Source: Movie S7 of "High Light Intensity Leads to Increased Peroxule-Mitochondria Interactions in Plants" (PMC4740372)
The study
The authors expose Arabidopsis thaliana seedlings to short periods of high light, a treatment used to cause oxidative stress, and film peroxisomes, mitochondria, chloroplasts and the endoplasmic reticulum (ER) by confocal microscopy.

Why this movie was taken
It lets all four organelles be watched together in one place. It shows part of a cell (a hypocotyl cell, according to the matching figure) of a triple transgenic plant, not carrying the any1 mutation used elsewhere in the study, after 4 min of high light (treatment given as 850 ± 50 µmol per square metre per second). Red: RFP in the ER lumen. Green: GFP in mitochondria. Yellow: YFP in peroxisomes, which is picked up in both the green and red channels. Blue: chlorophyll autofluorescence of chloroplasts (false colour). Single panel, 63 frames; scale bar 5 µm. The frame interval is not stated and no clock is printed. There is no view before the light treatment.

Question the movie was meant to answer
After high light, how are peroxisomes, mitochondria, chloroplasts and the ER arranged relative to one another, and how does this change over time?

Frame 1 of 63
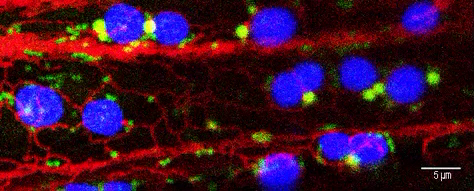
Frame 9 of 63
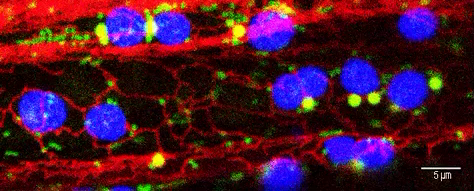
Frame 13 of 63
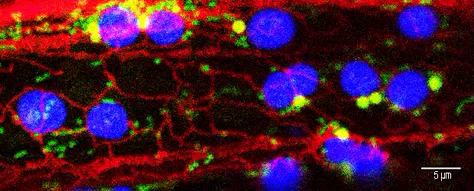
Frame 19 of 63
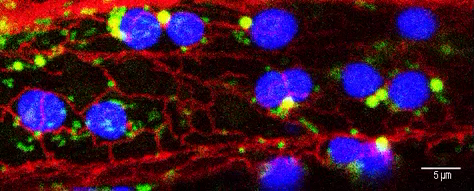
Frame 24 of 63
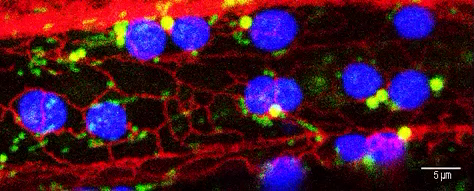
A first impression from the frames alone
Chloroplast pair, peroxisome and ER tubule turn together as one rigid unit. Between about frames 11 and 20 the central pair moves and also rotates. The line joining its two chloroplasts goes from clearly tilted to nearly horizontal, by eye roughly 30-35 degrees. The notch peroxisome turns by about the same angle around the pair at nearly constant distance, and the cleft ER tubule swings from oblique to upright. The notes tested association only by translation, which shared streaming can mimic. Joint rotation is harder to get from parallel flow, so it favours a mechanically coupled complex. Simple confinement in the notch is still possible.

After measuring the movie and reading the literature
Chloroplast pair and lodged peroxisome turn together
In one light-stressed plant cell, one two-lobed chloroplast swings by about a third of a right angle and the peroxisome in its notch swings with it, with an overlying ER strand following more loosely, though simply being wedged in the notch could explain this.

What cannot be settled comes first: this is one two-lobed plastid in one cell, with two turning events. The tests that would separate a tether from simple wedging (z-stacks, actin depolymerisation, pulling the peroxisome away) cannot be run on this file.

Within that limit, the turning is real. The pair axis falls from 32 degrees at frame 1 to about 0 by frames 20-24, about 30 degrees of it between frames 11 and 20 and mostly in two jumps. The peroxisome's bearing follows with r=0.99 and slope 0.95; frame-to-frame changes correlate at 0.86-0.88 without lag. Allowing rotation cuts its positional scatter from 0.47 to 0.15 um. At frames 52-54 a 17-degree swing and return shows the same following. The surrounding ER does not rotate (-2 against -29 degrees), and lobe separation and area hardly change, so field rotation fails and focal tilt is not the main cause.

'Rigid' is too strong. Four large steps carry much of the correlation, which falls to 0.60 without them. The peroxisome overshoots by 8 degrees at frame 54, and over frames 25-63 it wanders up to about 3 px sideways, with slope 1.37. The ER strand matches the net swing but lags about 15 degrees at frame 20, kinks at frame 8, and its branch point slides at frames 17-18.

Joint rotation excludes coincidence and parallel flow, but not confinement. The 'pair' has overlapping, waisted lobes of constant spacing, probably one dividing or joined plastid (inference), and a body held in such a waist must follow it. Another notch body in this movie kept its place across a gap about as tightly while shifting along it, but its identity is uncertain and the turn was smaller. In Movie S6 a peroxisome travels more than half way round a plastid whose long axis hardly changes, which suggests sliding attachment. None of the four other movies opened repeats the event and none labels the ER; S4 and S5 were not opened.

The source paper already says, for Movie S6, that the association persists 'despite the rotation of the chloroplast'; for Movie S7 the passages read and Figure 3J give only clustering. Later work from that group proposes that peri-plastid ER holds these organelles, and that large chloroplasts oscillate and rotate; a review describes evidence for tethering. What remains is a measured single instance of a known association, with an ER strand sharing the plastid waist.

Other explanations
1. Direct peroxisome-plastid tether as the needed cause (about 25%; may coexist with confinement). For: zero-lag following, including f53. Against: a notch gives the same; in S6 a plastid-associated peroxisome changes bearing by more than 180 deg while the plastid's long axis hardly turns, though that axis may be set by flattening. A review reports push/pull evidence for tethering.
2. One rigid complex including the ER strand (about 5%). For: matched net angle, sharper co-rotated average. Against: lag of about 15 deg at f20, kink at f8, sliding branch point at f17-18.
3. Tilt of two plastids through the focal plane (about 3%). Against: separation and area near constant. A small out-of-plane part is not excluded.
4. Shared streaming or field rotation (about 1%). Against: surrounding ER -2 against -29 deg.
5. Raster-scan distortion (about 1%), judged by inference only: both lobes lie on nearly the same scan lines, and the new angle persists after f20.

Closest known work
Nearest: PMC4740372 (source, opened): already states persistence of the peroxisome-chloroplast association through plastid rotation, in one oval any1 plastid, without ER label or measurement. Left as new: a measured angle-by-angle case in a non-any1 two-lobed plastid, and an ER strand across the same waist.
PMC8990311 (opened in part): ER lies between organelles, peroxisomes and mitochondria become confined in small peri-plastid ER polygons after high light, and a mitochondrion and plastid relocate in tandem with ER; no rotation found in the passages read.
PMC10726010 (opened in part): plastid-ER contacts cause tandem behaviour, large chloroplasts 'oscillate and rotate'; no lodged peroxisome in the passages read.
PMC4809892 (opened in part): review describing Gao 2016 and Oikawa 2015, tweezers and laser pressure-wave support for peroxisome-chloroplast tethering; primary papers not opened.
PMC9632854, PMC9802074 (not opened, abstracts in search only): peroxisome-chloroplast interaction counts; three-organelle proximity.

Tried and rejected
Direct line fitting of the strand was noisy (outliers at f8 and f55-58), so masked texture matching was used. The first peroxisome track was wrong at f1 and f20 and was redone. The right-hand pair track jumped between adjacent peroxisomes and is not used, so no second clean notch case exists. The S6 comparison relies on a long axis that flattening may set; its mitochondrion track was often lost. Searches for ER or peroxisomes at plastid division sites found no match.

